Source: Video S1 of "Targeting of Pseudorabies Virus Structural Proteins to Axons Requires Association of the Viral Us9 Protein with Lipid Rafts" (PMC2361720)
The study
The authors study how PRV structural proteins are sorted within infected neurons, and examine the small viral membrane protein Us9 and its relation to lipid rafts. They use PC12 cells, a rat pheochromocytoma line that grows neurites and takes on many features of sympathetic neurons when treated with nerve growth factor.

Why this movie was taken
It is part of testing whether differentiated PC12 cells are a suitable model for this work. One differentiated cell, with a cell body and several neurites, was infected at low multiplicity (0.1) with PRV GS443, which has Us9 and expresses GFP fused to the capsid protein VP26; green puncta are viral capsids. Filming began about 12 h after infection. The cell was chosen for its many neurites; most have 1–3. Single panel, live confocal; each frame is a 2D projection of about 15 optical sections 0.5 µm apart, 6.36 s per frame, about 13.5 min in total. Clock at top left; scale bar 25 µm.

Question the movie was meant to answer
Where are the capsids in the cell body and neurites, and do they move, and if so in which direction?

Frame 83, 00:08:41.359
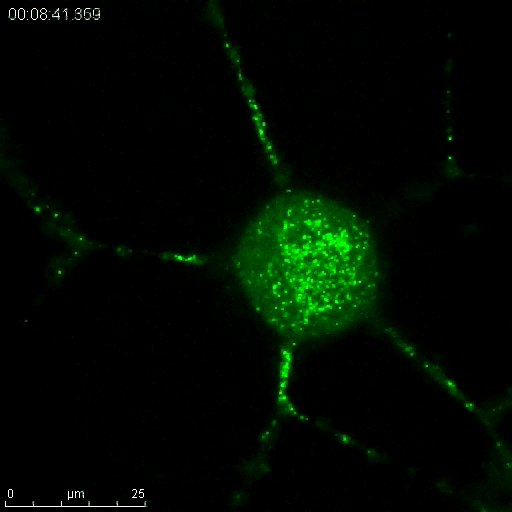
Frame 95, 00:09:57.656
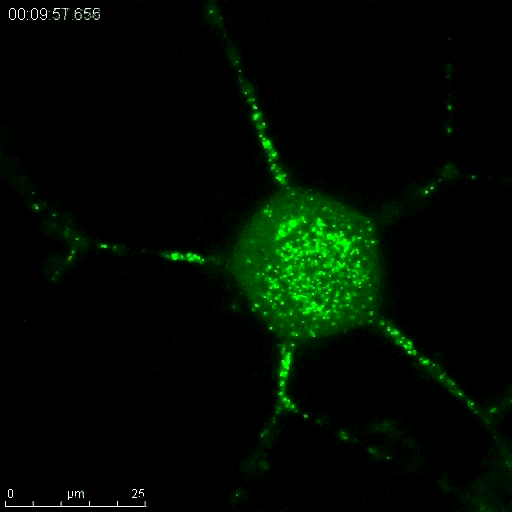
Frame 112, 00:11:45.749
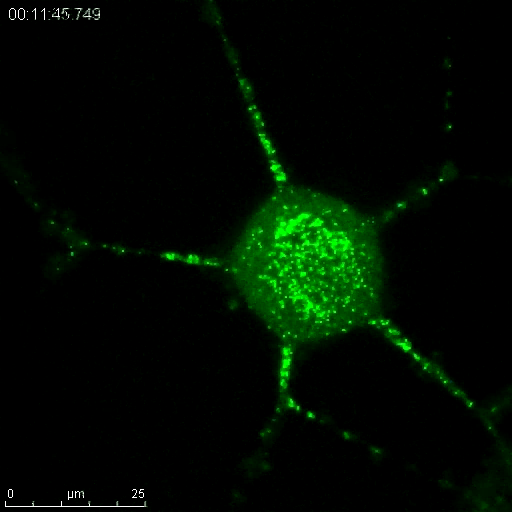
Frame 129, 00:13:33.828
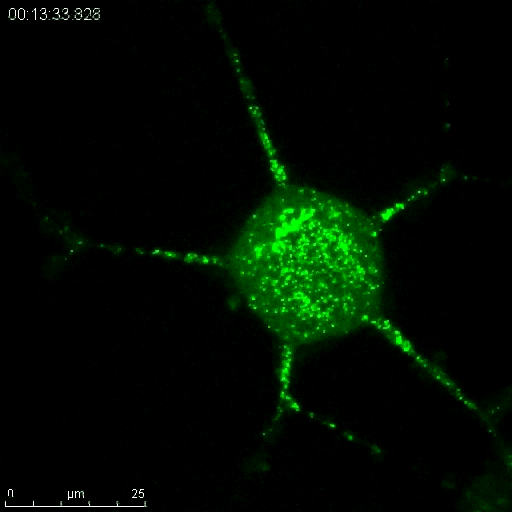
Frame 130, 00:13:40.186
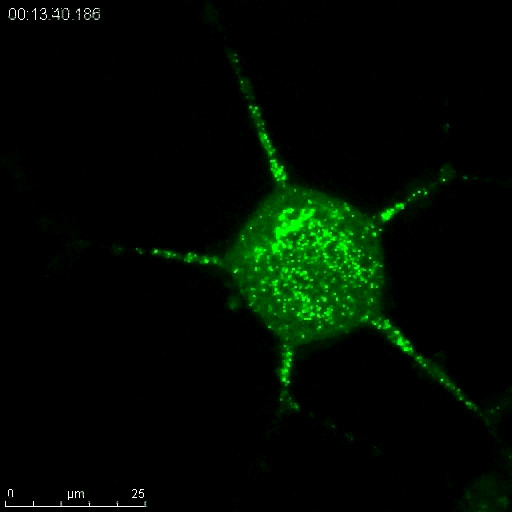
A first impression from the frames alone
A compact group of bar-shaped capsid clumps appears and becomes brighter and larger. Seen: around frames 89-95 short bright bars stand out from the punctate mass. By 112-130 they form a brighter, larger clump of several fused or parallel bars, and smaller clumps lie beside it at the end. Individual puncta elsewhere in the mass stay separate. Known: herpesvirus capsids can gather in nuclear assembly sites, and fluorescent VP26 fusions can aggregate in some herpesviruses. Inference: this may be an assembly site, a capsid array, a VP26-GFP aggregate or a cytoplasmic envelopment cluster. Imaged depth drifts over the same period, so growth may be partly exposure of a structure that was already there. In frame 1, when neurite roots were also in view, this place was dense but less compact, which leaves real reorganisation possible.

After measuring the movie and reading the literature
Capsid clump reappears as imaging depth returns
In one filmed cell, a bright clump of virus capsids that seems to form late was already there in the first three frames, left view as the imaged depth changed and came back; whether it also grew a little cannot be decided.

The decisive test, the original z-stacks with a nuclear marker, is not available, and my substitutes for depth matching disagree. What follows concerns one clump in one cell.

Herpesvirus capsids are built in the nucleus, leave it and are wrapped in the cytoplasm. A compact capsid cluster forming in four minutes would be worth knowing about. The first reader saw bright bars emerge from frame 89 and grow to frame 130, and warned about drifting depth.

The bars are real: faint at frames 86-88, clear at 90-93, then fused into a bar of about 8 µm. Mean signal in the final outline rises from 86 to 221 while the central mass stays flat or falls, so brightness scaling is not the cause.

But they did not first arise then. All three opening frames show two bars in an arc at the same place, around the same dark hole and beside the same lump; they are gone by frame 6. Resemblance to frame 2 falls, stays low, and peaks again at frame 95. That score alone is not specific, since other patches can exceed it, and the mirror order holds only for frames 2-5. Total bar signal is 90,500 in frame 1 and 97,577 in frame 130, or 75,066 and 74,005 with a stricter cut. Meanwhile the soma outline shrinks by 22% and recovers, and several neurite roots dim and return. A depth change that hides and re-exposes a lasting structure fits best; the cause, focus drift or cell movement, is inferred.

Did it also grow? Matched by total outline, late signal equals early signal for frame 1 (1.04) but is 1.16-2.01 times higher for frames 2-10, while 14 control patches average 0.72 with a maximum of 1.23. This speaks for growth or compaction. Yet matching by the north-east or east outline gives the opposite sign, and by the west a stronger effect. Tilt or shape change therefore defeats the test. Clump and area share a slow trend (r = 0.97), but short-term changes agree weakly (0.41), a small bleb recovers only partly, and many pixels are saturated.

The paper does not discuss the clump; Figure 1A is the first frame and shows the ring containing it. S2 and S3 show large, mostly steady masses; no clump is seen to form in 3 of 3 other movies. Tagged-VP26 masses are well known (PMC3432071; PMC12716837). Verdict: real structure, apparent formation largely an artefact of depth, some growth possible, identity unknown.

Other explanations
1. De novo formation at frames 89-130 (about 5-8%). For: clump/core rises to 1.85 vs 1.00 at frame 1. Against: bars present in 3 of 3 opening frames with similar total signal.
2. Depth change plus real growth or compaction of the existing clump (about 30%). For: late/early 1.16-2.01 at matched outline for frames 2-10 against control mean 0.72, max 1.23; more pixels >230 at equal total; bleb and SW outline suggest the end is not as deep as frame 1. Against: NNE and E outlines give the opposite sign; frame 1 gives 1.04; saturation and tilt.
3. Cell moving, spreading or settling instead of focus drift (15-20%, overlaps the others). For: outline recovery differs by side. It also changes the sampled depth.
4. Brightness scaling or splicing (<3%). Against: no repeated frames or jumps; core mean stays flat or falls.
Identity: VP26-GFP aggregate, nuclear capsid site and cytoplasmic cluster are not separable here.

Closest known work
PMC3432071 (opened, selected passages), nearest: tagged VP26 of HSV-1 forms nuclear aggregates, often without capsids; it also states that a PRV mRFP-VP26 strain makes nuclear aggregates and discusses assemblons. Same: compact bright masses of tagged VP26. Different: HSV-1, electron microscopy, other cells and tags. PMC12716837 (opened, selected passages): eYFP-VP26 nuclear clusters in HSV-1 mutants, and juxtanuclear clusters including linear arrays in a gK mutant; fixed cells. PMC2913958 and PMC3116869: abstracts only. Left as new: nothing established; only a possible minutes-scale reshaping of one clump in live PC12 cells, untested.

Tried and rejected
First crop cut off the clump and first neurite boxes were misplaced; repeated with corrected positions. Outline-profile matching gave frames 83-93 for all of early frames 1-9, so does not resolve depth; taken literally it matches frame 1 to about frame 88, where the clump is much weaker. Random-patch null: not specific. Hysteresis and sector matching were meant to separate growth from drift; total-outline matching favours growth, sectors contradict one another. Blob counts in other movies are dominated by saturation, and the largest S3 blob splits into two midway. Searches on PRV nuclear capsid motility found no closer open paper.

